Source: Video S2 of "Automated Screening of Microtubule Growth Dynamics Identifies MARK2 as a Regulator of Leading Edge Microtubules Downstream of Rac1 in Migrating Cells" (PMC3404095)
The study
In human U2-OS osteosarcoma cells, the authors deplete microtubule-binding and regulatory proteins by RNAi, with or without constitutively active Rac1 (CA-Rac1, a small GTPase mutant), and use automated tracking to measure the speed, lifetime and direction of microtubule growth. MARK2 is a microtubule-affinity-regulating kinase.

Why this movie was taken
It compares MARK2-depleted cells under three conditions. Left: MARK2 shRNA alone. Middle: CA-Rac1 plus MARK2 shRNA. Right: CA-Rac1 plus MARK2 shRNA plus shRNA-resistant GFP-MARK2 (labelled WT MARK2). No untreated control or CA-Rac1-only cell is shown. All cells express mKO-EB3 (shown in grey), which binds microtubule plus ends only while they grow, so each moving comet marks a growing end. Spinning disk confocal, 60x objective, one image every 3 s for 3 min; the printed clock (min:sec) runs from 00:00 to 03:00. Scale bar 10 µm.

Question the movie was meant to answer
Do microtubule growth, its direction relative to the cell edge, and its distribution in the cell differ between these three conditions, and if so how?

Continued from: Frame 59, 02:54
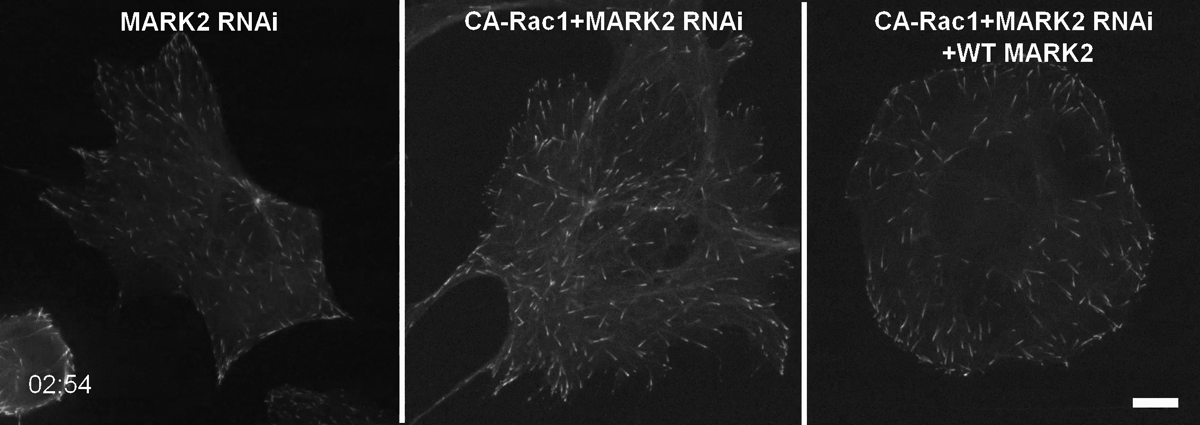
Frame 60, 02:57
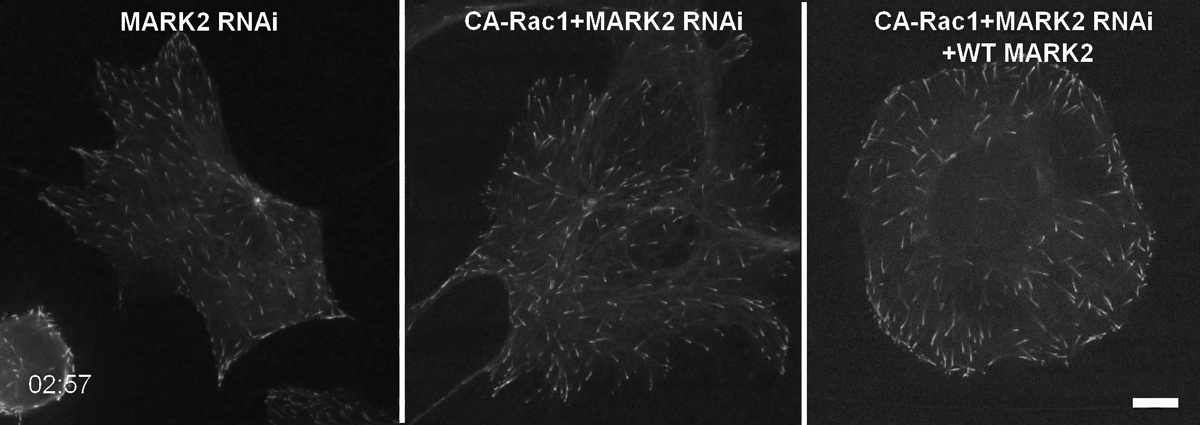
The microtubule crossing the nuclear region of the MARK2-restored cell keeps polymerising. Its EB3 comet advances another 1.1 µm or so, about 0.35 µm/s, so growth has now held nearly the same pace for four consecutive steps, with no catastrophe. On the opposite side of the nucleus, several neighbouring ends each grow outward by roughly 1–1.5 µm, and others move away from its upper rim. Outward growth therefore occurs around much of the nucleus, not only in the fan below it.

At the lower flank, where those paths diverge, one small EB3 spot stays in place while nearby ends advance. It might mark a nucleation site, possibly the centrosome, or a microtubule growing along the optical axis; one interval cannot decide.

This cell brightens as a whole, background included, so its fuller periphery does not show added growth. Both MARK2-depleted cells keep their focus and pattern, without clear change.

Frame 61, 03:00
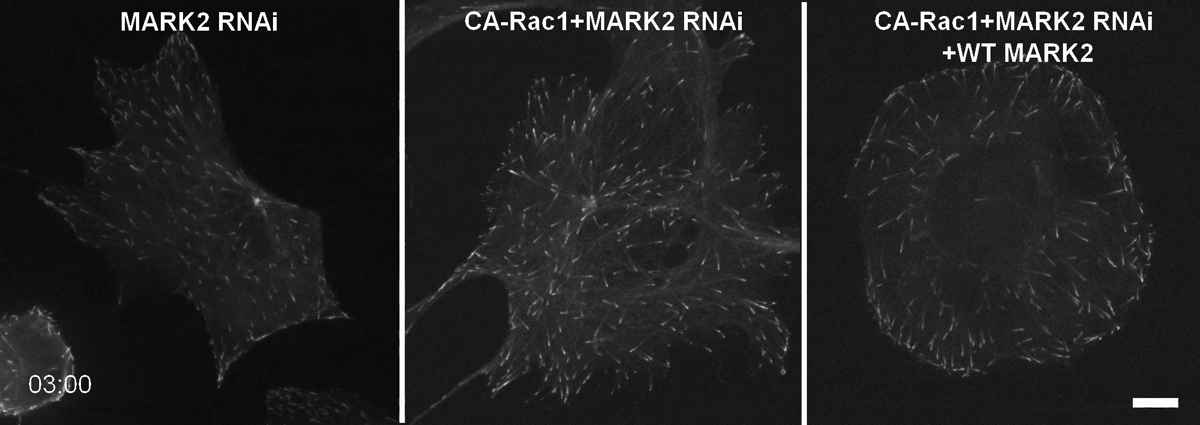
The microtubule crossing the nucleus of the MARK2-restored cell keeps growing: its EB3 comet advances about 1.0 µm, a fifth consecutive step near 0.35 µm/s. Beside the nucleus, outward ends add roughly 1.1–1.3 µm, but two near the lower flank manage only about 0.5 µm, so neighbouring ends differ in pace. The stationary EB3 spot there has almost vanished, which weakens my suggestion of a centrosome; an end that stopped growing or left the focal plane fits better. The previous whole-cell brightening has reversed, confirming flicker.

Both MARK2-depleted cells end with their focus and pattern intact. Across the movie, growth persists in all three cells but at different paces: median comet speed is about 0.34 µm/s with MARK2 shRNA alone, 0.24 µm/s with CA-Rac1 added and 0.29 µm/s with MARK2 restored. In all three, ends slow in the outermost 2 µm, where they run along the edge. Organisation differs too: with CA-Rac1, the cell lacking MARK2 has a strong aster and mixed interior directions, while the restored cell has sparse central and mainly outward peripheral growth. MARK2 may promote that arrangement, but one cell per condition leaves this untested.

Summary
Each mKO-EB3 comet marks a microtubule adding tubulin at its plus end, so the movie shows where the array is growing, not all its microtubules. All three cells polymerise throughout, replacing individual ends within seconds while their outlines barely change.

The MARK2 shRNA cell keeps a bright focus, probably its centrosome, and sends ends into its lobes and along its concave edges (00:00–03:00). At 02:45 some ends also grow back toward the centre. The CA-Rac1 cell without MARK2 keeps a strong aster that emits steadily. Ends pack onto a shared path beside the nucleus at 01:42 and fan apart by 01:57, and at 02:42 neighbouring interior ends grow in opposite directions. In both cells only about 6% of tracked ends first appear within 5 µm of the focus, so most start or resume growth elsewhere.

The MARK2-restored cell is discoid. Its nuclear region stays sparse, while outward and edge-parallel growth fills a peripheral band. Some ends cross the nucleus or grow inward (01:12, 02:30). One inward end pauses at 02:15–02:24, restarts, and then holds about 0.35 µm/s to 03:00.

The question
Yes for these three cells; the cause is not settled. Growth speed differs: median 0.34 µm/s with MARK2 shRNA alone, 0.24 with CA-Rac1 plus MARK2 shRNA, and 0.29 with MARK2 restored, the order holding throughout, assuming the single scale bar applies to all panels. Distribution differs: comets are about four times denser in the outer 2 µm than deep inside the restored cell, but only about twice in the two depleted cells. Direction differs away from the edge: 5–10 µm inside it, 55% of growth in the restored cell points within 30° of straight outward, against 36% and 21% in the CA-Rac1 and MARK2 shRNA-only depleted cells; inward growth is 3%, 10% and 22%. Within 2 µm of the edge, growth is mainly edge-parallel in all three. Cell shape affects these angles, and lifetimes were not resolved.

This movie has no untreated or CA-Rac1-only cell, but the study's Video S1 shows one of each. By the same measure they grow at about 0.30 and 0.22 µm/s. The CA-Rac1 cell is slower than the cell beside it in both movies, so CA-Rac1 may slow growth even without MARK2. It is also discoid, with sparse central and little inward growth, like the restored cell, which fits MARK2 being needed for that arrangement. With one cell per condition, this remains a suggestion.

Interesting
1. With CA-Rac1, the MARK2-restored cell is discoid, like the CA-Rac1 cell in Video S1, but the depleted cell is irregular (00:00–03:00). MARK2 might help Rac1 spread cells evenly, or shape itself might arrange the microtubules. The shape difference is clear here; its cause is unknown. Confine cells of every condition, including CA-Rac1 alone and kinase-dead MARK2 rescue, on identical micropatterns, then track comets.

2. The restored cell shows no obvious aster. MARK2 might favour non-centrosomal growth: in other cells it phosphorylates CAMSAP2 and keeps this minus-end anchor on the Golgi [PMC12058119]. Or the centrosome may lie outside the focal plane. Confidence is low. Image z-stacks with centrosome and Golgi markers, and follow regrowth after nocodazole washout.

3. Successive ends reuse one oblique route across the restored cell's nuclear region (01:12, 01:57, 02:12), while another grows the opposite way along the rim to meet them (02:15). Reuse is convincing and a faint line marks the route; guidance by older microtubules is inferred. Image tubulin with EB3 and cut the route with a laser: later comets should lose that path if existing microtubules guide them.

